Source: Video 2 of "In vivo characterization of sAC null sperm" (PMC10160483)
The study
The authors compare sperm from wild-type (WT) mice and mice lacking soluble adenylyl cyclase (sAC), a bicarbonate-stimulated enzyme that makes cAMP. They examine sperm taken from the epididymis, sperm recovered after mating, and sperm inside the female tract.

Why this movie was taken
It examines ejaculated sperm, recovered from the uterus of WT females after mating and placed on 100-µm-deep slides at 37°C. Columns: WT (left), sAC-/- (right). Rows, after 20 min incubation: no addition (-); 20 mM bicarbonate plus 5 mg/ml BSA (+HCO3-/BSA); 0.5 mM 8Br-cAMP, a cell-permeable cAMP analog, plus 0.5 µM IBMX (+cAMP). Coloured tracks are drawn by computer-assisted sperm analysis (CASA, IVOSII Hamilton Thorne) and are not fluorescence: motile green, progressive turquoise, hyperactivated pink, static red, not counted yellow. The males carry acrosome EGFP and mitochondrial DsRed2 transgenes. CASA acquisition was 45 frames at 60 Hz; the playback speed of this file is not stated. No scale bar or clock is shown.

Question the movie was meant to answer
How do ejaculated sperm of each genotype move in each medium?

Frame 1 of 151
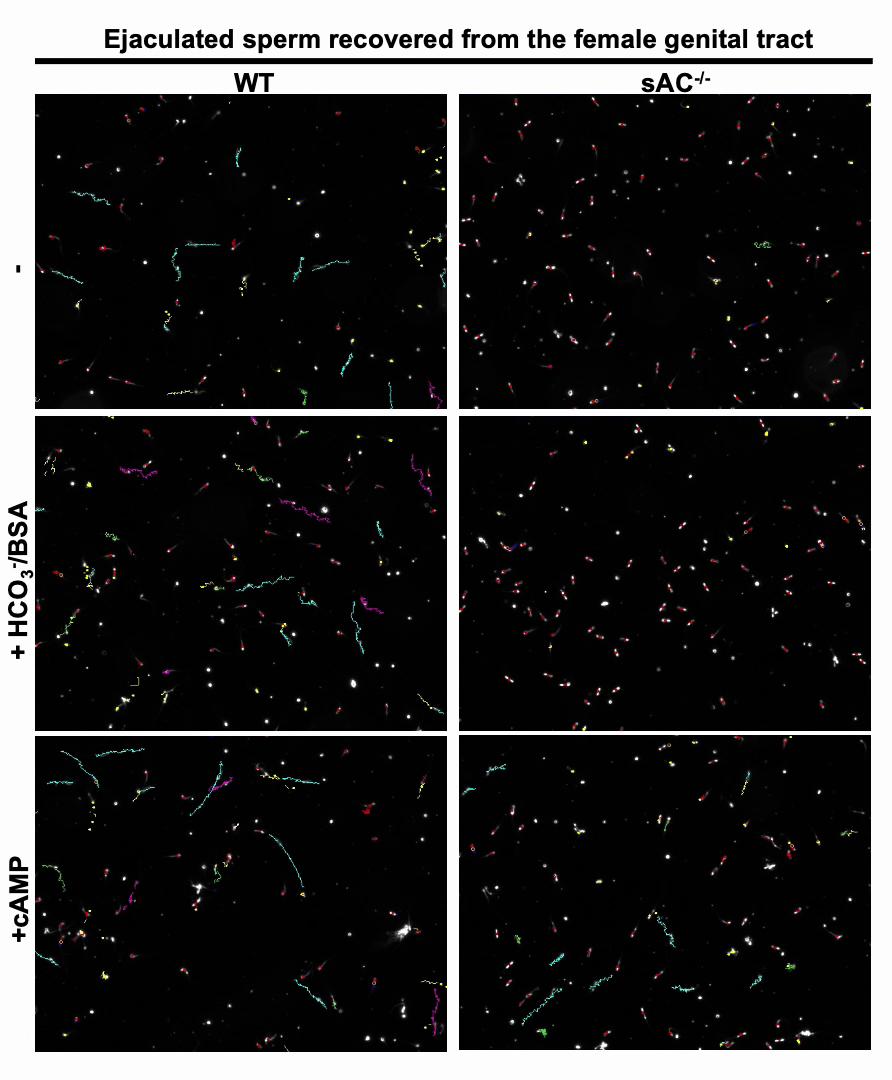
Mouse sperm swim by bending a flagellum in which dynein motors slide microtubules, powered by ATP. At ejaculation, bicarbonate normally stimulates sAC to make cAMP; cAMP activates protein kinase A, which raises beat frequency and supports capacitation. Hyperactivation, a high-amplitude asymmetric beat, also needs calcium entry through CatSper, as other work shows. These sperm met seminal and uterine fluids before recovery, so the experiment asks whether mating can activate flagella lacking sAC, and whether bicarbonate or cAMP supplied directly can do so.

The CASA tracks already drawn here summarise movement over an acquisition, so this frame reveals each population's behaviour before the cells visibly move. WT sperm swim even without additions, several along progressive paths, though many cells are static. With bicarbonate/BSA, more WT tracks are zigzagging and classed hyperactivated; with cAMP, WT sperm make long progressive paths, with a few hyperactivated. sAC-null sperm are almost all static without additions and remain so in bicarbonate/BSA, as expected if the bicarbonate sensor is missing. With the cAMP analog and IBMX, some null sperm progress, although many stay static. Their flagella therefore probably retain working motors and lack mainly the upstream signal. The bright clump among cAMP-treated WT cells is probably agglutinated sperm or uterine material.

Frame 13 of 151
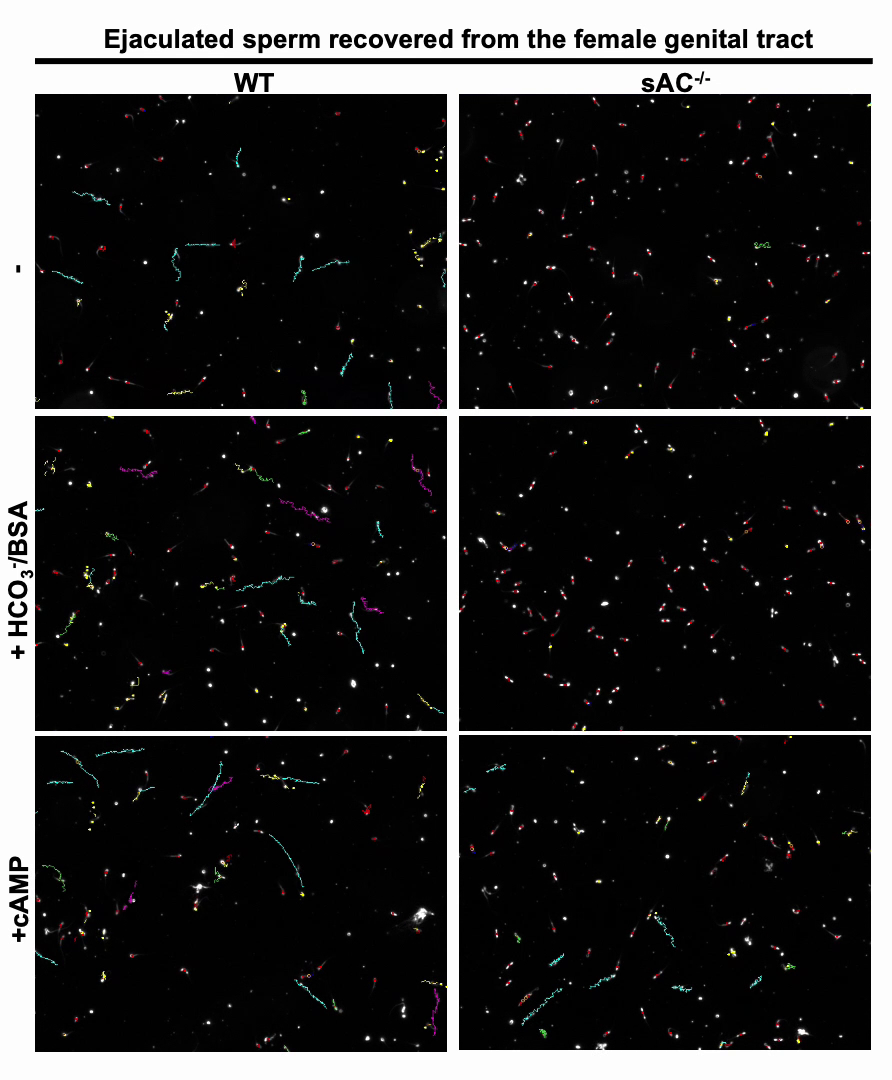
The bright clump among the cAMP-treated WT cells is swimming, which favours agglutinated sperm over inert uterine material. It advances steadily, obliquely past a static sperm, with a tuft of fine filaments streaming behind it. Those filaments are probably flagella of cells stuck together by their heads, beating roughly in the same direction so that their thrusts add. Medium flow is a poor explanation, because the static sperm around it shift only slightly. Individual heads are not resolved, so a few motile cells could instead be pushing attached material. Head-to-head agglutination is reported in many mammals (PMC7463926), and one clump cannot show that cAMP caused it. CASA has drawn no track for the group, so track counts miss this motility.

Several sAC-null sperm under cAMP also advance along their tracks, and a small bright clump in that field gains a little under half its own length with a tail behind it, so the moving cells are not only WT. sAC-null sperm in bicarbonate/BSA still hold their positions, giving no sign that those flagella are producing effective thrust over this interval.

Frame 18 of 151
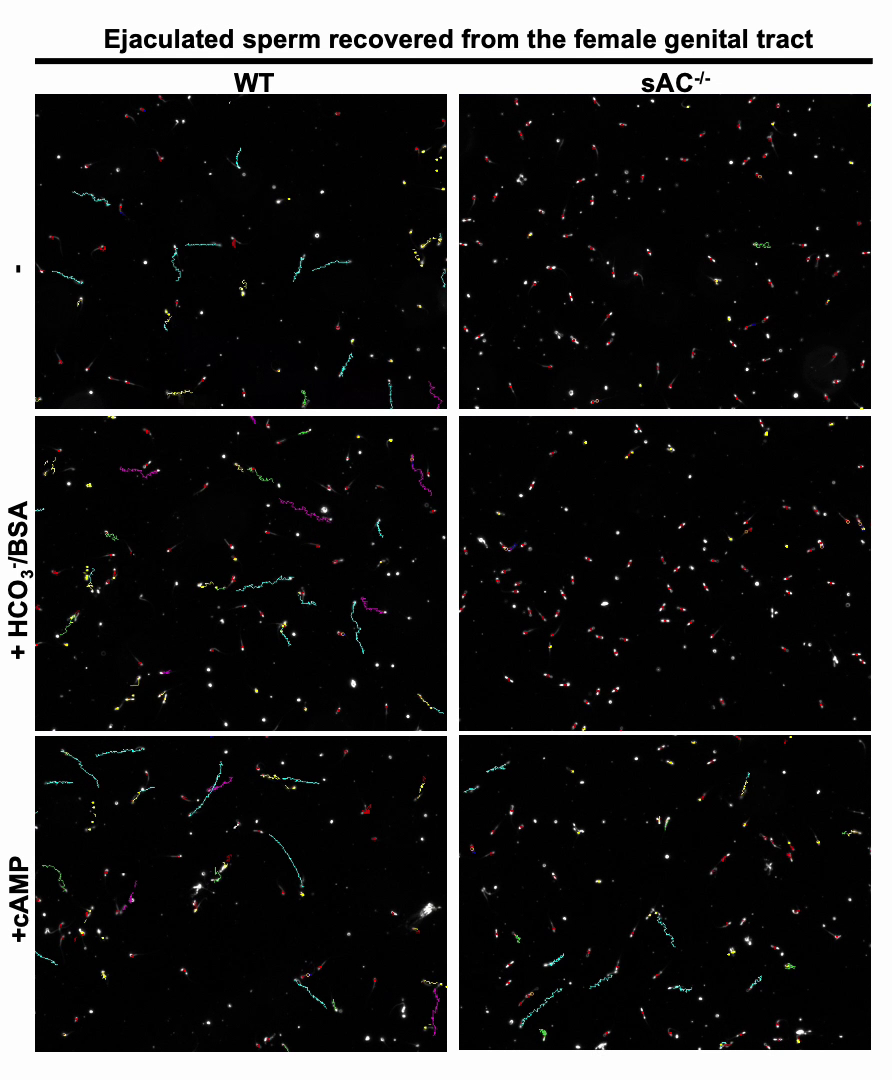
The agglutinated WT sperm under cAMP keep swimming on the same oblique course, advancing by less than half the length of their compact body. That body is now narrower, with bright streaks running roughly along its direction of travel, and the trailing flagella are drawn into a tighter, straighter bundle. This supports the earlier reading that the cells lie head-forward and push together, although the tightening could be one phase of their beats or a roll of the group. A small bright projection at the front keeps its place as the group moves, so it is probably an attached cell.

A second clump near the middle of the same field changes outline but stays put. Its flagella probably point in different directions, so their thrusts largely cancel. Active beating therefore need not produce travel; how the cells are joined also matters. sAC-null sperm in bicarbonate/BSA still do not advance.

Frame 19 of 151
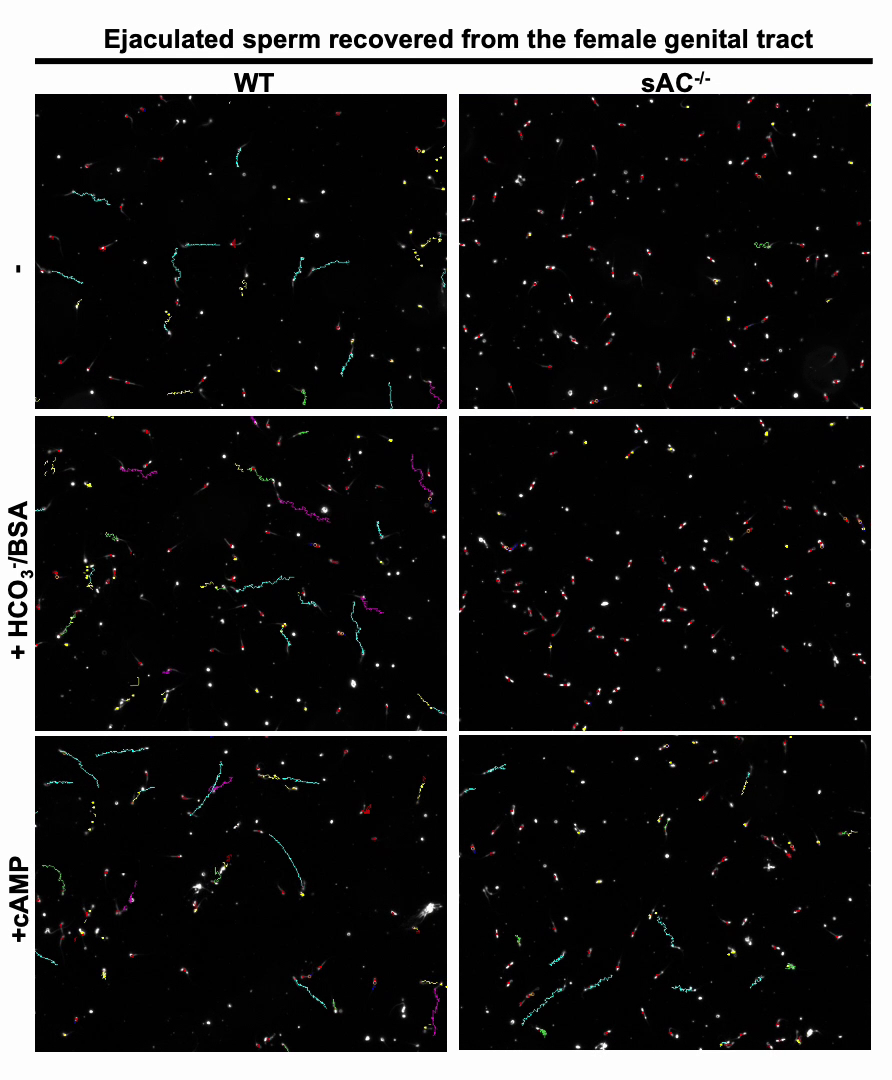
The WT sperm without additions and with bicarbonate/BSA have not really jumped here. Motile cells that stood at one end of their tracks are suddenly at the other, while static neighbours keep their places, so these clips have probably restarted. The reset shows each motile cell's net travel over one acquisition, at most about 0.75 s at 60 Hz, and the unmoved static cells argue against drift. Without additions, WT sperm follow fairly straight paths; with bicarbonate/BSA, the hyperactivated heads zigzag yet still gain ground, as large asymmetric flagellar bends would produce.

The sAC-null fields restart too, and they separate the treatments. Under cAMP, null sperm on progressive tracks switch ends, so their flagella drive real travel. With bicarbonate/BSA the null cells stay put, and without additions only one sperm, on a short zigzag track, switches ends. The motors therefore probably work and lack mainly the cAMP signal.

The cAMP-treated WT group does not reset; it advances slightly as its trailing flagella fan out again. The earlier tightening was therefore probably a beat phase or roll, not lasting alignment. Its front now splays into several prongs, so my single attached cell was probably too simple: several heads or flagella may project there.

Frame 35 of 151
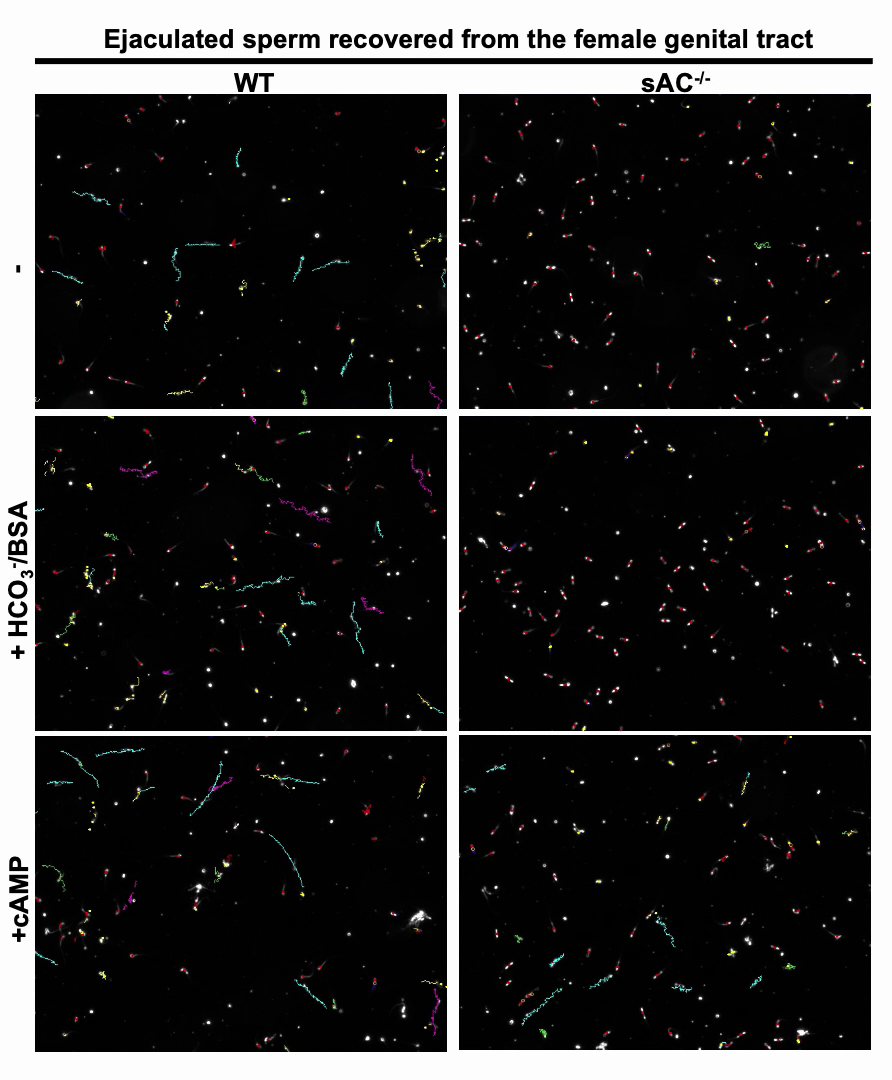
The agglutinated WT sperm under cAMP have not swum backward. The group jumps back along its path in a single step just after the previous frame, then advances again on the same oblique course, so this clip has restarted like the others, one frame later. What follows is the same swimming seen again, not independent evidence of persistence.

The repeat does let me judge the group's speed. In about two-thirds of a clip it gains roughly one and a half body lengths, or about two-fifths of the longest single-cell track in its field, which took a whole clip. Its pace is thus about 60% of that cell's. Joined flagella therefore give directed thrust but no speed advantage over the fastest cell here, probably because the clump adds drag and some beats oppose others. In deer mice, large aggregates likewise force sperm to swim against one another (PMC4123693). The filaments go from a long trailing bundle to a shorter, splayed arrangement as the group advances, consistent with imperfect coordination.

sAC-null sperm in bicarbonate/BSA make almost no headway; without additions, only the one zigzagging cell gains a little ground.

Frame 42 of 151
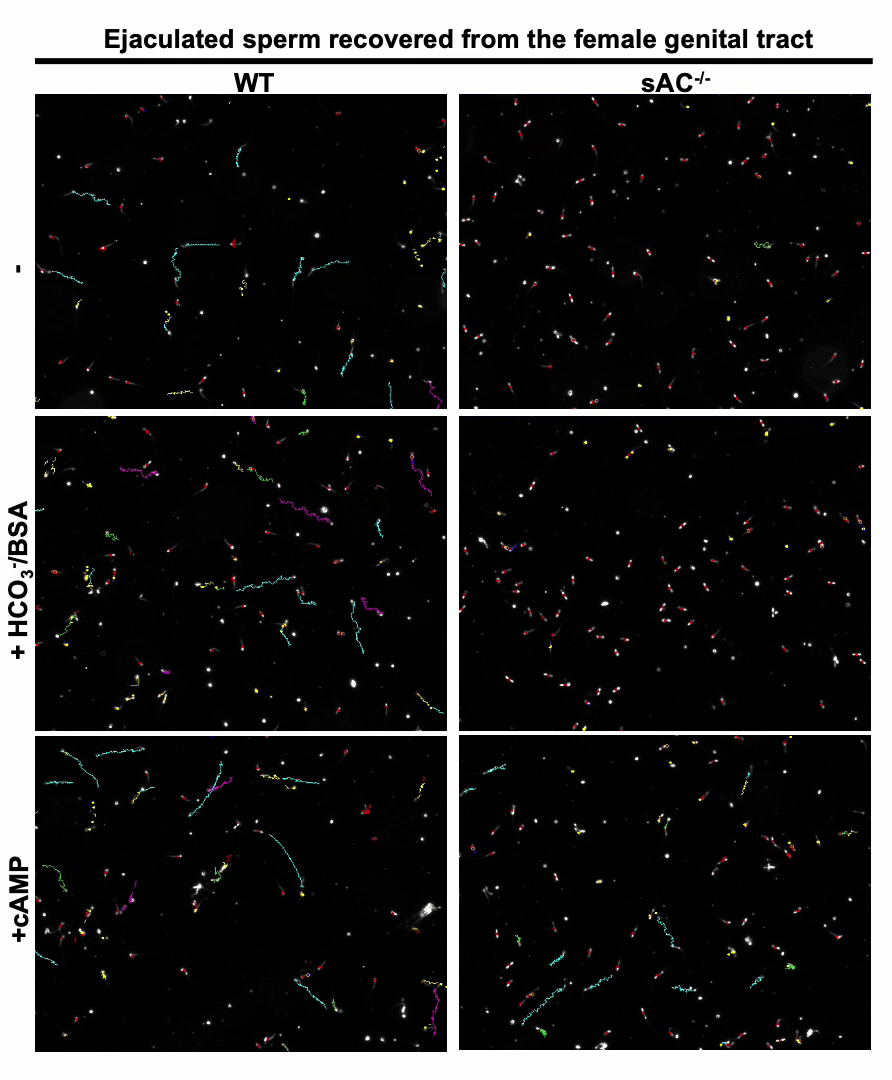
The agglutinated WT sperm under cAMP keep swimming obliquely, advancing by roughly two-thirds of the length of their compact body. The heads pull into a narrower, more elongated mass, and the splayed flagella draw out behind it into a longer, straighter bundle, while one slender projection still leads. The flagella therefore probably shift repeatedly between spread and gathered phases as the group travels, so my description of a one-way change from long bundle to short splay was too simple. A roll of the group could look much the same. This is the same recorded moment as just before the clip restarted, so I would not count it as a second beat cycle. Static sperm beside the group travel little, so its own thrust still explains its travel better than flow.

The null fields have just restarted. Under cAMP, several sAC-null sperm switch ends of their progressive tracks, and a small untracked clump jumps back by about its own length, so cells of this genotype also travel once given cAMP. Null sperm in bicarbonate/BSA show no clear headway; without additions, one zigzagging cell again jumps back a short way.

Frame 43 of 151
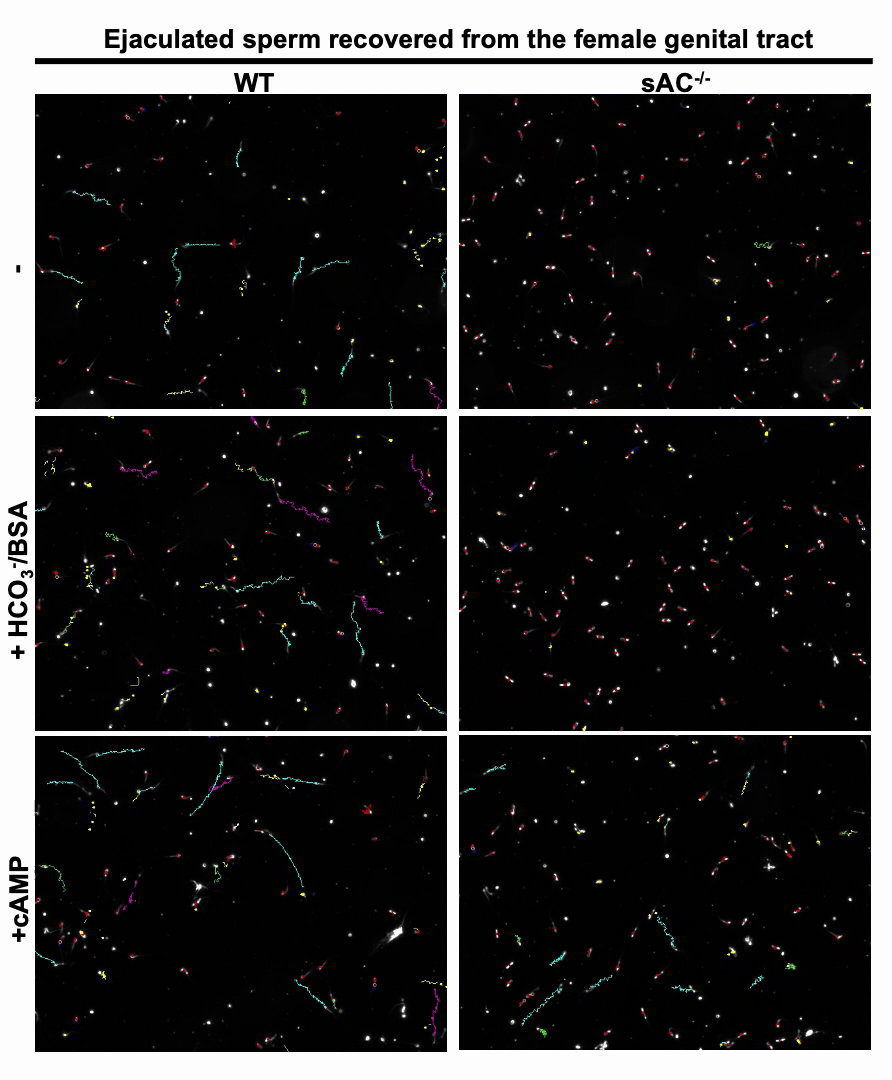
The agglutinated WT sperm under cAMP have not reversed: the group snaps back along its path in one step, about two body lengths, while the static sperm beside it hold position and only change outline slightly. No flagellar beat could do that between neighbouring frames, so the clip has restarted again. The last restart came just after frame 19, making one loop about 23 movie frames. For a 45-frame, 60 Hz acquisition, probably every second frame was kept, at about 33 ms each.

The reset spans the group's net travel over roughly 0.75 s, slightly more than half the longest single-cell track in its field, which supports the earlier speed estimate. At the clip's start the cells form a narrow, bright spindle, with a long flagellum slanting ahead and a bundle trailing behind; by its end the body is broader and streaked. At least one flagellum therefore probably pushes out of line with the rest, spending energy without adding much forward thrust.

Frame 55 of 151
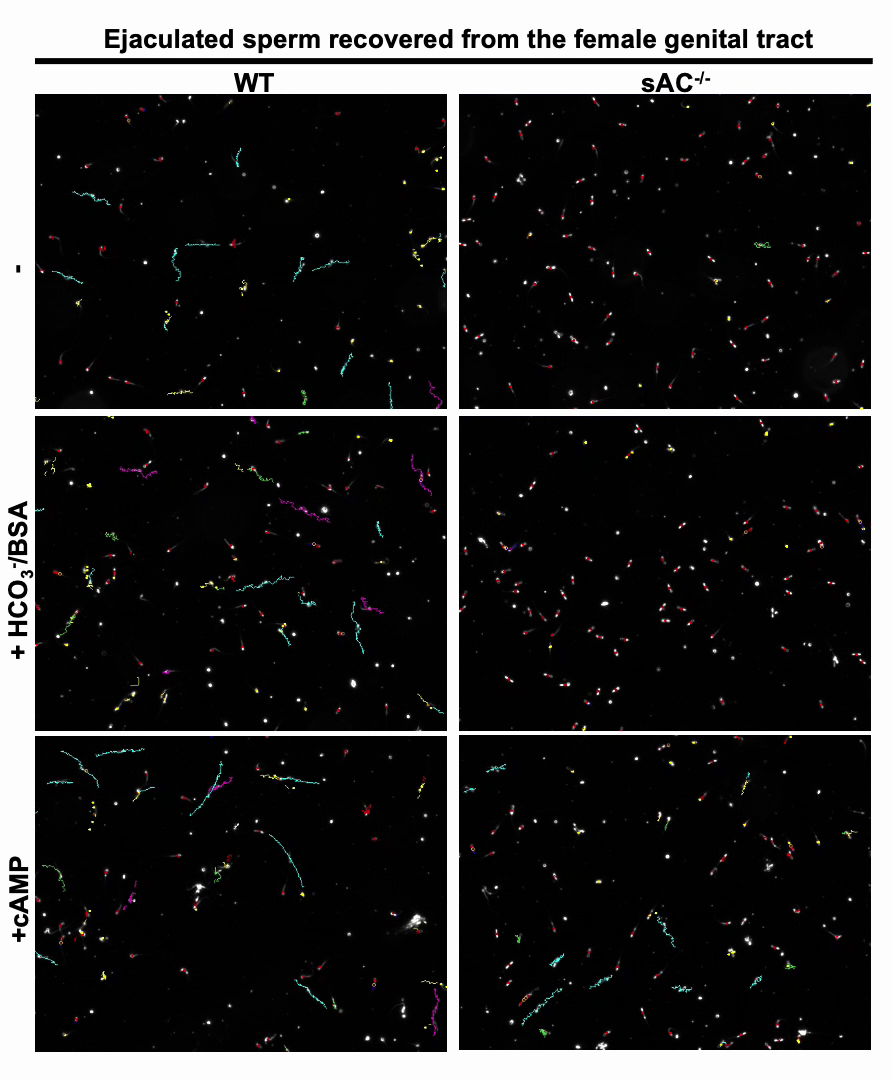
The agglutinated WT sperm under cAMP keep swimming as a unit while their arrangement loosens. Over about half a clip the group advances a little more than one body length, without an obvious stall, as the narrow spindle opens into a broader fan of separate bright streaks. Thrust is therefore probably averaged over several flagella beating out of step, so a change in grouping does not stop travel. The long filament that slanted ahead sweeps steadily round to point sideways as the group moves, and fades. A single flagellum making a slow, wide sweep would do this, though a roll of the group could contribute. Short prongs now splay from the front beside it.

sAC-null sperm with bicarbonate/BSA still make no clear headway, and without additions only one zigzagging cell advances slightly. Under cAMP, two null sperm lying side by side, heads together and one tail strongly curved, shift only slightly while other null cells progress, a reminder that restoring the signal does not mobilise every cell.

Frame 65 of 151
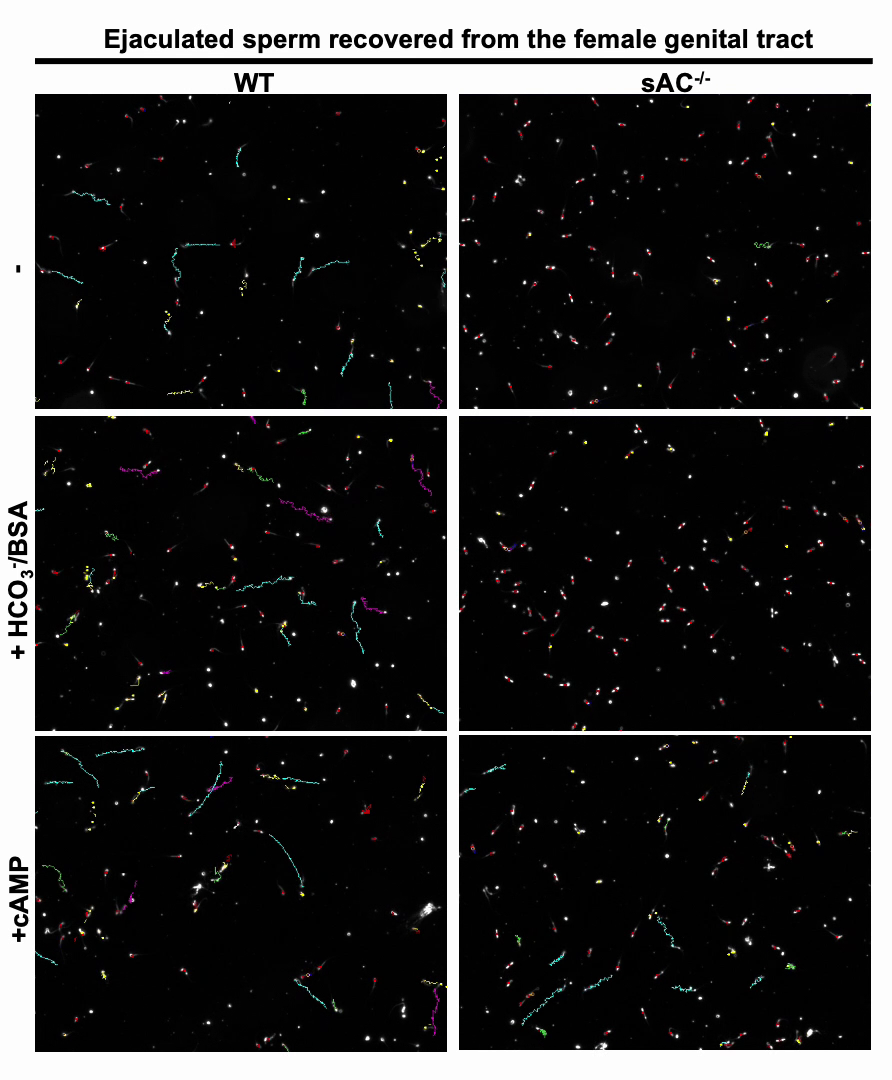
The cAMP-treated WT group keeps swimming obliquely, gaining about another body length over the last half of its clip as the splayed fan gathers into a compact block of roughly parallel streaks. Its pace is only slightly lower than in the first half, so regrouping changes its speed little. At this scale viscosity dominates and a swimmer stops almost at once when thrust stops. A sustained advance therefore implies that some flagella are pushing most of the time, as expected if they beat out of step. Any drag saved by the slimmer shape must be small beside that thrust, or offset by less favourable beating.

The flagella trail in a longer bundle while a thin projection juts from the front, exactly as just before the previous restart, so this is the same recorded moment again.

In the null cAMP field, which has just restarted, several progressive sperm jump back to the starts of their tracks, confirming net travel that the adjoining pair of null sperm lacks. Null sperm in bicarbonate/BSA make no clear headway; the untreated field restarts too, with only its one zigzagging cell visibly displaced.

